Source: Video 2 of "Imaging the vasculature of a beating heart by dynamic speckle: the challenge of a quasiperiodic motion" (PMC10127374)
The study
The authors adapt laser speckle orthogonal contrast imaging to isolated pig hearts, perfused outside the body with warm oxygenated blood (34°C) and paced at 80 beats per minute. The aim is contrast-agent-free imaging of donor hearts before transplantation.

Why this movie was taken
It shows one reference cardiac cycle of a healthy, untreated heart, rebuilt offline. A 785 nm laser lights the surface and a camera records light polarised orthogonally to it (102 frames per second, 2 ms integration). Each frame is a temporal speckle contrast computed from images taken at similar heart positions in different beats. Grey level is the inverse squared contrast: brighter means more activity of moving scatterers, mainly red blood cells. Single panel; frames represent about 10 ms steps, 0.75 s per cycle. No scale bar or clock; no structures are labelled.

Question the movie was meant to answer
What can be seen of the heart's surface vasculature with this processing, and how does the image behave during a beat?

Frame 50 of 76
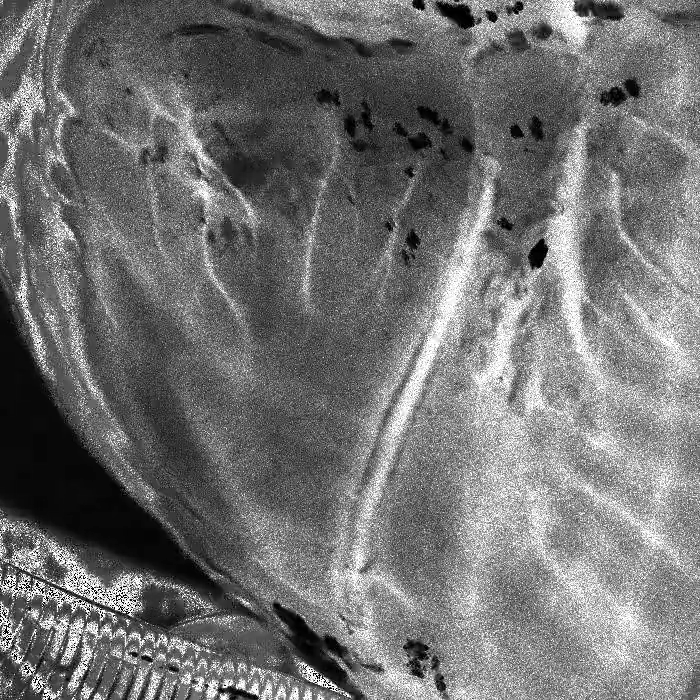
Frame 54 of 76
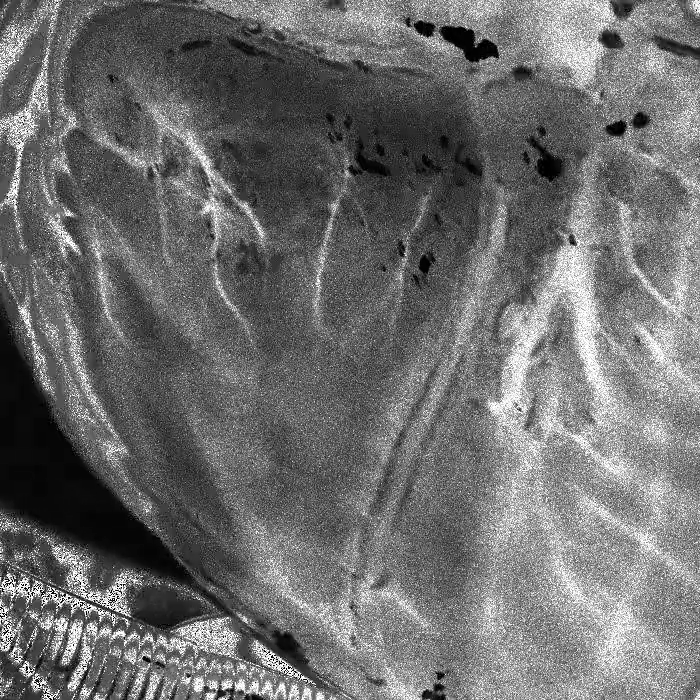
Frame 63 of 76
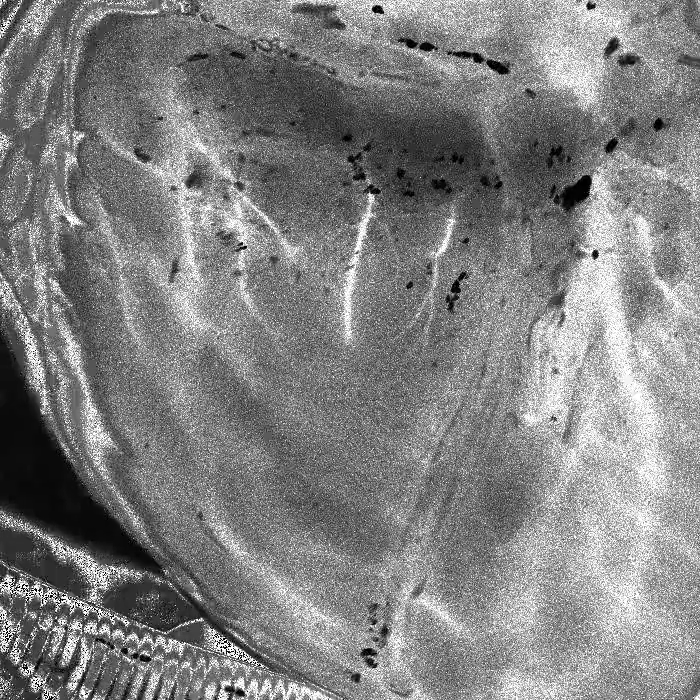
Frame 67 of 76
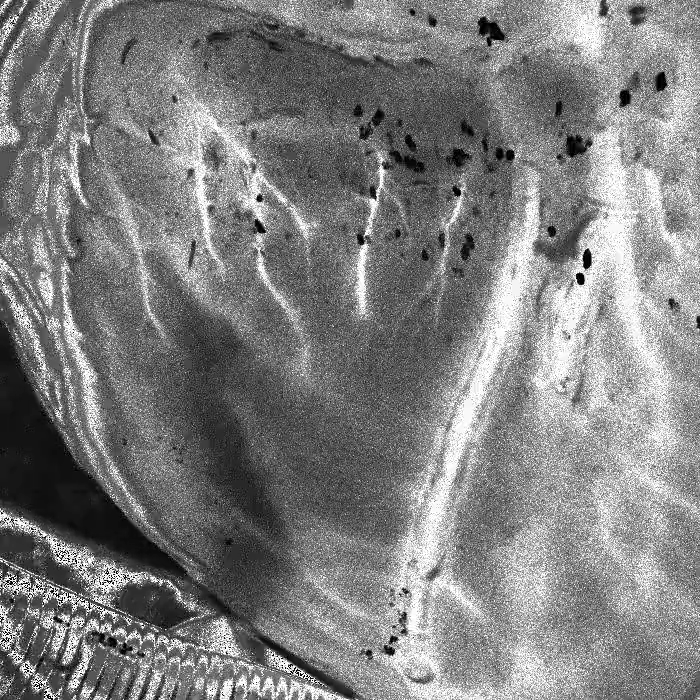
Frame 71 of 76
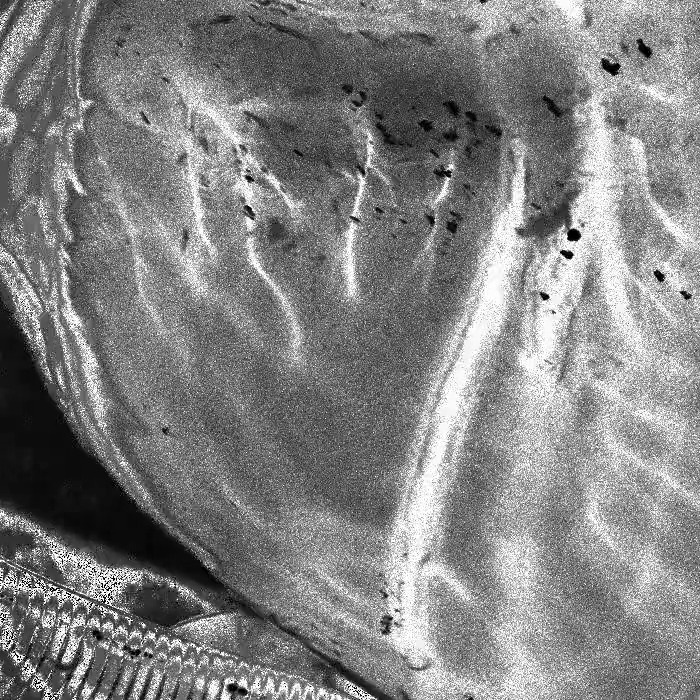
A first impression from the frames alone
One surface trunk loses almost all red-cell activity once per beat while its neighbour stays active. Seen: the long trunk falls from bright to barely above muscle by about frames 56-61, then is broad again by frames 67-71. The forked trunk is bright throughout. A faint track about as wide as the trunk, edged by dark lines, remains at frames 54-63, so the vessel footprint does not clearly shrink. The notes report the same fade in the study's differently processed movie. Inference: near-stasis of blood fits better than collapse or emptying, and the two trunks have opposite phasic behaviour, as an artery and its companion vein could. If so, speckle could separate artery from vein without contrast. Changing tissue cover or tilt remains possible.

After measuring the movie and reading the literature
One heart-surface vessel goes quiet each beat
In one isolated beating pig heart, the flow signal of a large surface vessel drops to about the level of the muscle around it for roughly 100 milliseconds during what looks like contraction while a neighbouring vessel stays bright, which would fit an artery whose inflow is briefly halted, although the vessel's identity and flow were not tested.

A coronary artery of the left ventricle fills mainly while the heart relaxes, because contracting muscle impedes inflow; venous outflow tends to peak during contraction (established; PMC8919076). One trunk in one isolated pig heart appears to show the arterial pattern. The tests that would prove it (flow probe, pressure, raw images, dissection) cannot be run from these files, so the fade is seen and its cause is inferred.

I straightened the long trunk in every frame using landmarks outside it. Mid-trunk grey falls from 250 in the quiet phase to 99 at frame 60, against 78-88 in flanking muscle, and is 240 by frame 70. It spends 110-130 ms below a mid-level of 170. Six of seven segments fade almost fully; the distal one keeps 118. The fork stem stays at 226-246, while the one thin vessel followed reliably dims along with the trunk. The fade occurs in 2 of 2 movies of the same cycle, made with different contrast methods.

Motion blur cannot explain it: blur raises this signal, and the trunk is brightening when the wall moves fastest. Combining beats cannot either, since the spatial-contrast movie shows it.

The minimum coincides with greatest base-to-apex shortening, 11%. I infer systole, but the tracked area does not shrink, the landmarks drift somewhat, and tilt could mimic shortening. The heart was perfused backward through the aorta, so arterial inflow arrest is the simplest reading, at about 55%.

Edge lines stay 23-26 px apart in two of three segments, against full collapse. However, the bright core narrows from 34-36 to 14-16 px before vanishing, and the distal part fades first in both movies. A partly squeezed vein therefore remains possible.

The first reader's 'near-stasis' is favoured, not proven. 'Opposite phasic behaviour' is not supported: none of three fork parts shows it, though clipping could hide it. Artery and vein are unlabelled.

The paper prints the fade (Figs 3c, 6c) but labels it only by motion, and leaves quantification for later. Figs 4, 5, 9 and 11 were not opened. The nearest result, a systolic speckle trough in mouse ventricle (PMC10895051), already covers the phenomenon; what is left is its display inside one large vessel beside one that does not fade.

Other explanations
1. Emptying or partial squeeze of a thin-walled vein (about 25%). For: bright core narrows before vanishing; distal part fades first in both movies, as a squeeze toward the base would. Against: edge lines keep their spacing in 2 of 2 measurable segments; veins usually discharge in systole, and here signal is lost. Test needed, not possible here: raw-image width.
2. Tilt, tissue cover or defocus (about 12%). For: heart moves about 100 px, and the triangle area does not shrink, as with out-of-plane motion. Against: junction and fork followed through the fade with step-to-step correlation of at least 0.87 (at least 0.80 with a larger patch), the track stays visible, the fork stays bright. Test needed: raw images.
3. Processing artefact of combining beats (under 5%). Misregistration may make the dark edge lines, but the fade is also in the spatial-contrast movie, 1-2 frames later, as its recursive filter (alpha 0.3) would give.
4. Rising background hiding the vessel (under 3%): background rises late, but trunk grey itself falls from 250 to 99.

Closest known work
Nearest: PMC10895051 (opened, passages). Laser speckle on mouse hearts in vivo gives a biphasic signal, high in diastole and low in systole, ascribed to constriction of vessels in contraction. Same systolic fall; differs in being ventricular microcirculation. Left as new: the fall resolved inside one large vessel of an isolated pig heart, beside a neighbour that does not fade.
PMC8919076 (opened, passages): model compared with data; LAD flow diastole-dominant, arteriolar inflow impeded or reversed in early systole, venular flow systole-dominant. Supplies the mechanism; no optical imaging.
PMC10821768 (opened, passages): speckle flow maps of rabbit myocardial arteriole and veins under cardioplegic arrest, so no phases.
PMC10127374 (source, opened): fade visible in Figs 3c, 6c and both videos, not described.
PMC12361817, PMC11182162 (not opened; search openings only): speckle waveforms in brain and retina, the latter comparing arterioles with venules, so the comparison idea is not new.

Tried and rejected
Motion blur as cause: it would raise the signal. Temporal-contrast artefact: spatial contrast shows the fade. Opposite phase of the fork: 0 of 3 parts, near the display ceiling. Trunk as the only fading vessel: 1 thin vessel dims with it. Fade of the whole length: 6 of 7 segments only. Edge lines in the proximal segment: picks failed. 'vesselA' landmark dropped because its patch drifted. The distal-first lag (3 of 3 distal before 4 of 4 proximal segments; same order in Video 1) is suggestive only: clipping and local brightness can shift threshold crossings, and the return shows no matching steady order.

